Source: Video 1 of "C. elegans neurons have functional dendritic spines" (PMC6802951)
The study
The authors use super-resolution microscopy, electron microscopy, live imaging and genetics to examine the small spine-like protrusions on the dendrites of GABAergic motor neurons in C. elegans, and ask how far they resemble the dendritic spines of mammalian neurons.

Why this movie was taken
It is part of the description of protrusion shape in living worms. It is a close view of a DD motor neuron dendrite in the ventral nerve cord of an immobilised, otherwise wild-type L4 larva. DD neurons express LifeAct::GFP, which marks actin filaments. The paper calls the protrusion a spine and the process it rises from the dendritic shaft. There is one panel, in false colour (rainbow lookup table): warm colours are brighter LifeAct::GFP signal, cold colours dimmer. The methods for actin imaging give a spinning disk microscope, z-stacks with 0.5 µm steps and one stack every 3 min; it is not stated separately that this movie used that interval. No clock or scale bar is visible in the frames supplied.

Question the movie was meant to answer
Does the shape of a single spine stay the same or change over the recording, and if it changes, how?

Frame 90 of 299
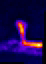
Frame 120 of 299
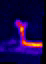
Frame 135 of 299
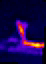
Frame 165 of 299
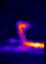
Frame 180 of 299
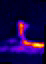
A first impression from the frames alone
The head gradually becomes two-branched: a shoulder becomes a lobe, then a discrete arm with its own actin spot and a deeper fork. Seen: a faint shoulder (90) becomes a shallow fork (120), a bright bent arm (165), a lobe (195), an arm with a small spot near its end (210, 225), and a wide Y with a bright end spot (285). The arm dims and draws in at 180 and 270 but always returns on the same flank, and the final notch reaches lower than at 120. Before 90 the head's bias was toward the other side (hook at 30-83), so the preferred side changed during the recording. Inference: beyond random head fluctuation, this may be a spine starting to split, a branched spine forming, or a spinule-like outgrowth toward a partner. A dim flank on that side at 1-15 suggests the site may predate the arm.

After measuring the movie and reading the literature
A worm nerve-cell spine sprouts a side branch
In one of one spines filmed here, over about twenty time points, the actin-labelled outline of a worm motor-neuron spine grew a side arm and became Y-shaped, which is what the authors made and published this movie to show.

Two tests that would settle the cause cannot be run: there is no membrane marker in this spine and there are no z-stacks. What follows concerns the actin-labelled outline of one spine.

The movie follows a spine on a DD motor neuron in a living L4 worm. The reader saw its head turn into a Y. That is real. The file holds 20 distinct images, each repeated about 15 times. Two separated limbs appear in 6 of 20 images: none of the first eight, a shallow fork at 120, and five of the last six, deepest at 285. The right flank's share of head signal goes from 0.06-0.12 in the first six images to 0.29-0.33 in four of the last six, and reach grows at every threshold. The head dims by about 44% while the shaft does not, though some late shaft pixels saturate, so display scaling and bleaching do not make the arm.

Some measurements go against the reader. The shoulder at 90 is no stronger than at frame 1. The arm collapses to its early size at 270, when the left bias is strongest of all. The right side dominates in only 4 of 20 images. So the growth is neither steady nor a settled change of side.

The best explanation is extension of a lateral actin-rich arm. Rotation of an already two-tipped spine remains open: arm size goes with head tilt (partly confounded), the spine looks about 2 pixels shorter late on, and turning about its own axis would leave neck and shaft still. Nothing here shows a partner, receptors, a spinule or division into two heads.

The finding is the published purpose of the movie. The legend says a thin spine extends a lateral projection to form a branched spine, and Figure 1J prints all 20 images, with arrows from the panel matching frame 90. Branched spines are one of the paper's four classes, seen also with a membrane marker and by EM. Figure 2 shows other branched spines with several inputs or receptor clusters.

In Video 2, none of 22 arrowed spines viewed at sampled frames gained an unambiguous Y, nor did any in the Video 3 crop. This fits the paper's remark that most spines were stable, and later work on these neurons. Mammalian spine-head protrusions and recurrent spinules are known. What remains unreported is two dips and recoveries of one arm, which is weak. Interest is low.

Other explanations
1. Rotation of an already two-tipped spine in the projection (about 16%). For: early right shoulder; arm size goes with head tilt (rho 0.73; step-to-step 0.38, p=0.11; the tilt mask partly overlaps the arm base); arm shrinks while the head leans left at 270; spine length drops from 24.4 to about 22 px after 195. Against: neck axis stays at x=21.6-22.8 and shaft row at 44.0-44.5, but rotation about the spine's own axis would move neither. Not excluded.
2. Actin refilling a pre-existing membrane lobe (about 8%). For: LifeAct fluctuates far more than mCherry; early shoulder. Against: signal reaches 3-5 px further.
3. Neighbouring process behind (about 1%). Against: the arm joins the head wherever visible.
4. Noise, bleaching, scaling: rejected.
5. Spinule, or splitting towards a partner: no evidence here on partner, receptor or division; these are possible fates of the best explanation, not tests of it.

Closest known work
Nearest: PMC6802951 (the source, opened): same spine, same event, same interpretation. Left as new: only the measurement and the note that the arm shrinks and recovers.
PMC8827443 (opened, passages): DD spines include a branched class (about 5.5%); L4 wild-type spines remarkably stable over 1-2 h. No branch formation on one spine in the passages read.
PMC3656002 (opened, passages): filopodia-like protrusions from hippocampal spine heads; transient ones average 40 s, LTP-induced ones last over 20 min. Differs in cell type and stimulation.
PMC9895827 (opened, passages): review; spinule recurrence at one head location, promoted by kalirin-7. Like the recurrence here, but in mammalian neurons and of identified spinules.
PMC3197663 (opened, passages): spine pairs sharing a bouton; no splitting passage returned.
PMC6057746 (abstract only): spine-like protrusions of these neurons.

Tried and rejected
Noise: arm-tip window changes several-fold against a background SD of about 1 per pixel. Repeated frames: continuous look is padding. Bleaching or scaling: head falls, shaft does not, arm share and reach still rise. Lateral drift: neck axis moves about 1 px. Threshold choice: same direction at five thresholds. A first two-peak test on R+G+B gave spurious peaks near column 24 in early images because that sum is not monotonic in the colour map; replaced by the inverted intensity.

